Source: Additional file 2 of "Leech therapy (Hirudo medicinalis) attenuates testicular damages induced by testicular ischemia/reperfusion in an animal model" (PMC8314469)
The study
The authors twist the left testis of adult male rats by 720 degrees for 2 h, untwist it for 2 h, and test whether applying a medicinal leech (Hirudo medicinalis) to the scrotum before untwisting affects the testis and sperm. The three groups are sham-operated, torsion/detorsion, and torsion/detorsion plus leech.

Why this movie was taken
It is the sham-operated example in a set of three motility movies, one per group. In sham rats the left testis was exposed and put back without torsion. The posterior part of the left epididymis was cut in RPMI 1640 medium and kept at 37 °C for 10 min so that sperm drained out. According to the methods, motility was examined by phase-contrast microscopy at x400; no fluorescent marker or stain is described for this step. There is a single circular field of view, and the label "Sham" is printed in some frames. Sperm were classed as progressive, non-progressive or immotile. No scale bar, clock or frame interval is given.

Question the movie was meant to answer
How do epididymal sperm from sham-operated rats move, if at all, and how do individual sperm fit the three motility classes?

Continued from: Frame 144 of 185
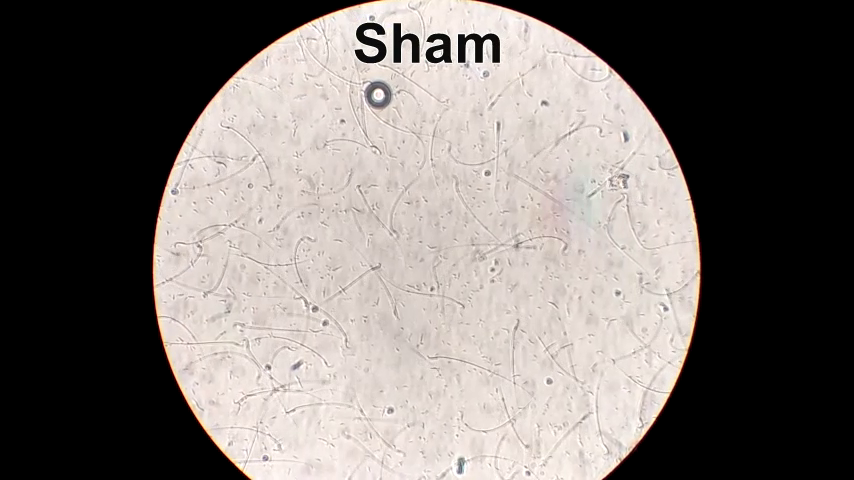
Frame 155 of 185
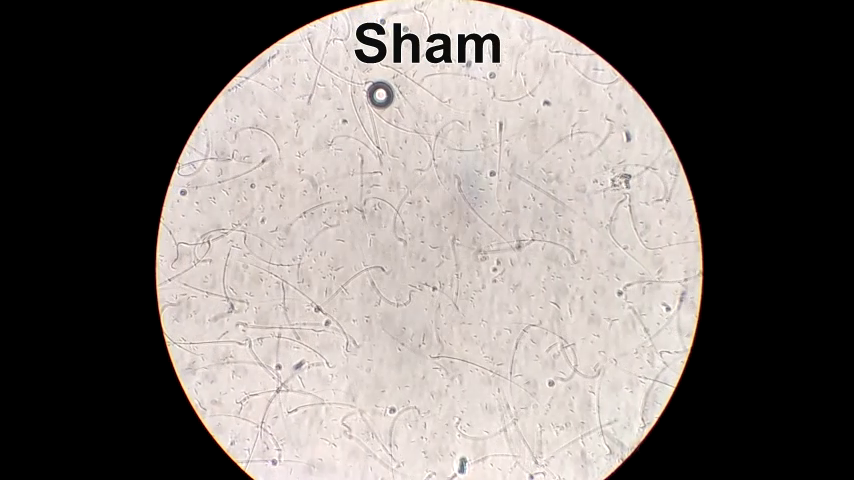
Working sperm keep cycling, and one may now be making headway. At the left, a flagellum reaching in from the field edge is straight, with its head beside a small clump. It sags slightly for a few frames, then is straight again with its head past the clump, roughly a quarter of its visible length farther and beyond the local particle drift. Comparing straight phases makes this a candidate progressive cell, though one repeat is thin evidence.

At the central particle, one flagellum alternates between straight and hooked within a few frames, then folds into a U. Its far end passes the particle in the straight phases, further weakening my idea that this end was glued there. A second flagellum there bends over and then keeps the same broad curve for the rest of the interval, probably a pause. The field-edge cell bows, straightens and bows again, continuing its cycle in place. At the star-shaped crossing, a hook releases and stays straight, while at the lower right an upright flagellum folds into a broad arch.

The V-shaped pair and a long curved flagellum above the star remain unchanged, still the best immotile candidates.

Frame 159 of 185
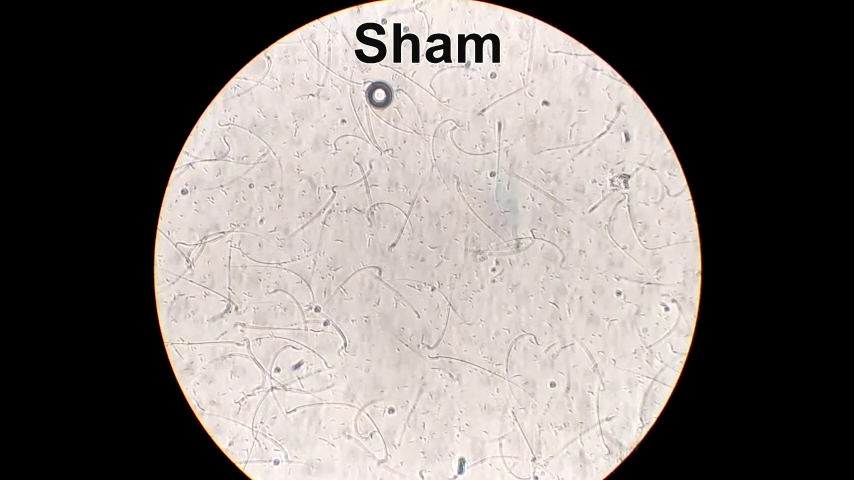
The tethered sperm build new bends on the left while cells elsewhere release theirs, as expected if each axoneme times its own dynein switching. At the star-shaped crossing, an upright flagellum folds steadily over four frames into an arch around the nearby round particle, its rear held at the crossing. Just above, another free front curls into a hook at a similar pace. Release can be quicker: at the central particle, the U gives way to a nearly straight line within about one frame. Near the air bubble, a bowed sperm also straightens. None of these cells clearly travels.

The sperm reaching in from the field edge no longer looks progressive. Its head, which had passed the small clump, is back beside it and its flagellum lies at a steeper angle, so the earlier gain was probably swinging rather than net thrust.

The V-shaped pair stays unchanged while neighbours beat, still supporting immotility.

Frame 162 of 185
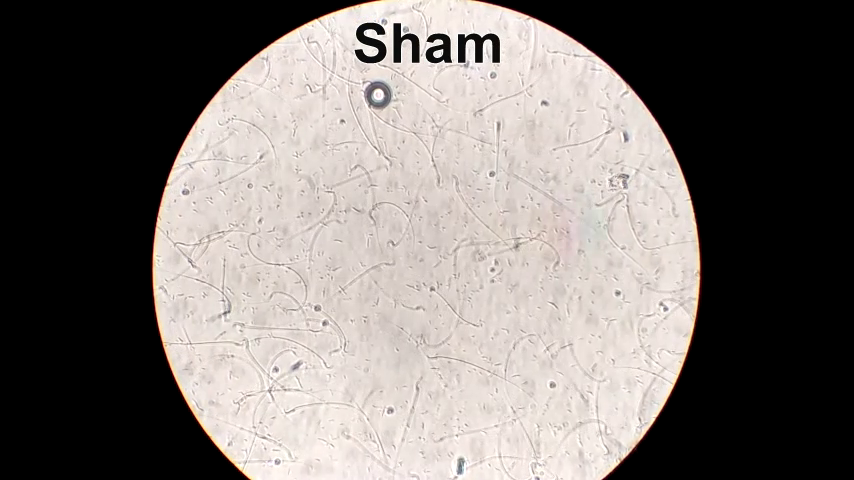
Many of the bent sperm release their bends here, probably as dyneins on the opposite side of each axoneme take over. Right of the air bubble, a U-shaped bend gives way to a straighter flagellum. Farther down, the hook near the middle of the field opens to a nearly straight line, and the loop at the lower centre unfolds. None of these strokes establishes net travel. Above the crowded cluster, an upright flagellum disappears from its line and is upright again a frame later, supporting beats faster than the camera samples, though it could also have left the focal plane briefly.

Beside the debris, a short, straight front segment stays still, then flexes at the last frame while both long limbs of the V-shaped pair keep their form. This is the front of a separate sperm: its flagellum runs behind the debris and out on the far side, and over the preceding frames it came down past the debris toward the pair, across the direction of particle drift. It is therefore a working, progressive cell that merely overlaps the V, and both limbs of the pair remain immotile candidates.

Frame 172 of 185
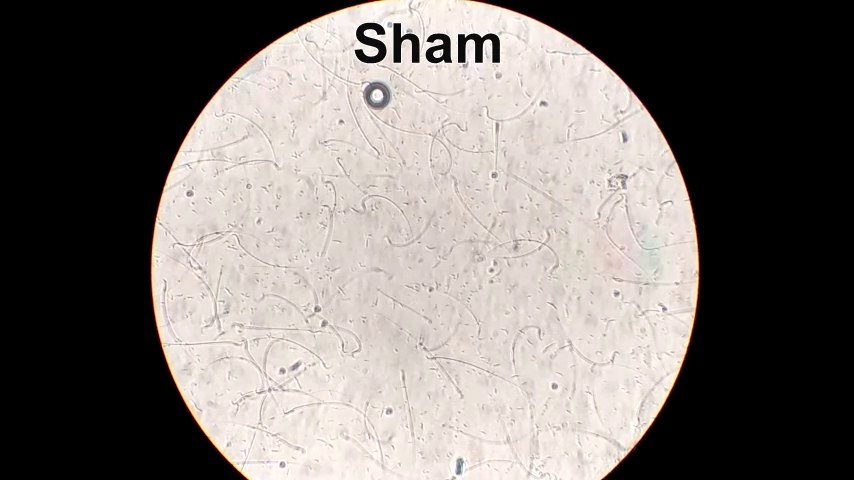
The sperm beside the debris has a working motor that bends both ways. Its short front segment curls away from the V-shaped pair, straightens, then curls back toward it by the end, as expected if opposing dynein sets take turns. It now beats against the debris and the pair without going farther, so contact is probably holding it up after its approach. Both V limbs keep their form throughout, so they remain immotile candidates.

Above the debris, another sperm is straight, hooks, then straightens with its head well past a small dark particle that barely moves. It is the leader of the two sperm that have been swimming from the upright still flagellum toward the field edge, and compared straight to straight it has covered about three quarters of its visible length over some seventy frames, several times the drift. Its bending waves are giving sustained thrust, so it is progressive. Nearer the air bubble, a straight sperm bends into a wide curve and holds it without advancing, probably a pause. In the lower part of the field, a broad arch tightens into a hook.

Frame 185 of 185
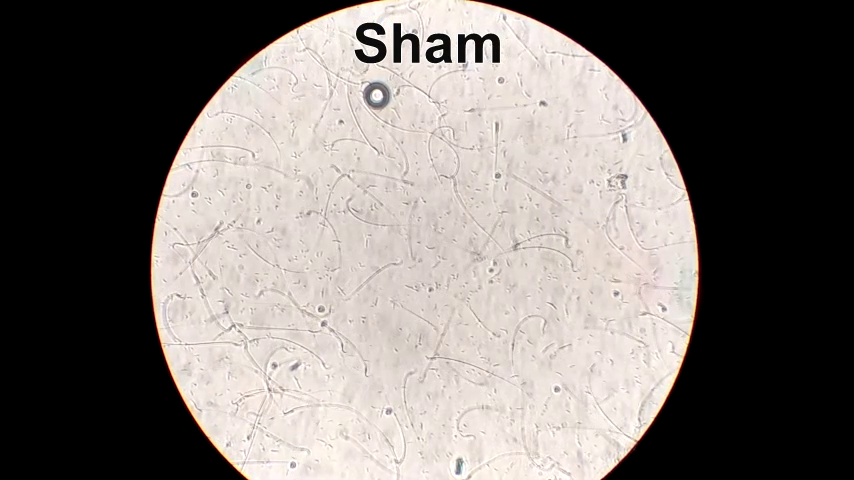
Many sham sperm are still beating as the movie ends, each probably running its own dynein cycle. Left of the debris, two sperm whose rears converge near a dark particle curve, straighten at slightly different times, then both hook downward again without leaving; the lower one had kept one broad curve for some thirty frames, so a long pause ended in normal bending. The hooked sperm beside the left-hand round particles unfolds outward, while at the left field edge an upright flagellum folds into a hook; neither single stroke proves progress.

Beside the debris, the front of the separate sperm curls, straightens and settles along the left V limb, still working but now obstructed. Both V limbs stay unchanged and remain immotile candidates. Above the debris, the progressive sperm bows and straightens with its head little farther on; it has reached the field edge, so this short stall does not undo its long advance.

This field therefore holds all three classes: several sustained swimmers, many cells beating vigorously in place and roughly a dozen that never change shape. Adhesion or crowding probably limits travel more than motor failure in the beating cells, but crossings prevent reliable class percentages.

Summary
Mature rat sperm, quiescent in the cauda epididymis, start beating on dilution. In other work, bicarbonate stimulates soluble adenylyl cyclase, the rise in cAMP switches on motility, and glycolysis and respiration supply ATP to the axonemal dyneins (PMC10335746, mouse). Beating was visible by frame 4. Many cells then folded, straightened and folded again in place. One with its head held near the field edge repeated its stroke about every twelve frames, another below the bubble about every seven, and neighbours beat out of step (94, 104), as expected from independent dynein cycles.

Other cells travelled. One slid behind the V-shaped pair and out on the far side (about 28–112). Two swam side by side from the upright still flagellum toward the field edge (88–172), one came down past the debris until the V stopped it (100–159), one crossed the lower centre (115–170), and the candidate noted at 124 probably kept advancing beyond its crossings. Matched beat phases put these cells at roughly three to four times the slow drift of loose particles, and some moved across that drift. About a dozen flagella never changed shape.

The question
The movie answers it. Sham sperm plainly move, and all three classes share one field. Progressive sperm are the travellers above, each covering from nearly half to about one visible flagellar length while hooking and straightening. Non-progressive sperm are best shown by the head-held cell near the left edge, the cells pivoting above the crowded cluster and those at the star-shaped crossing. Immotile candidates include both limbs of the V-shaped pair, the upright short flagellum nearer the centre and several beside the bubble. The moving segment beside the V belongs to a separate sperm. Slow swimming shows only when equal beat phases are compared over tens of frames, so short stretches undercount progressive cells. Without a frame interval, speeds and beat frequencies cannot be given, and frequent crossings leave class percentages uncertain. In the companion torsion/detorsion movie most flagella hold still, but one field per group cannot establish a treatment effect.

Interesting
1. Still sperm share the field with fixed particles, while other particles and one unchanging hooked sperm drift together. Some fixed cells may be live cells stuck to glass, inflating the immotile count. The drift is clear; the adhesion is a guess. Test with albumin-coated, deeper chambers and a viability stain.

2. Working sperm can hold a strong bend and then release it: a hooked front below the bubble (about 31–48) and a curved flagellum at the central particle (about 147–176). This could be calcium-dependent asymmetric beating, low ATP or mechanical snagging. I am fairly sure of the pauses, unsure of the cause. Test with high-speed imaging of free cells, calcium indicators, and altered calcium or energy substrates.

3. Small rods crowd the medium in all the frames. If bacteria, they could bind sperm or impair motility; they could equally be tissue debris. Identity is unknown here. Test with Gram stain, culture and a DNA dye, then repeat motility in filtered medium after aseptic collection.

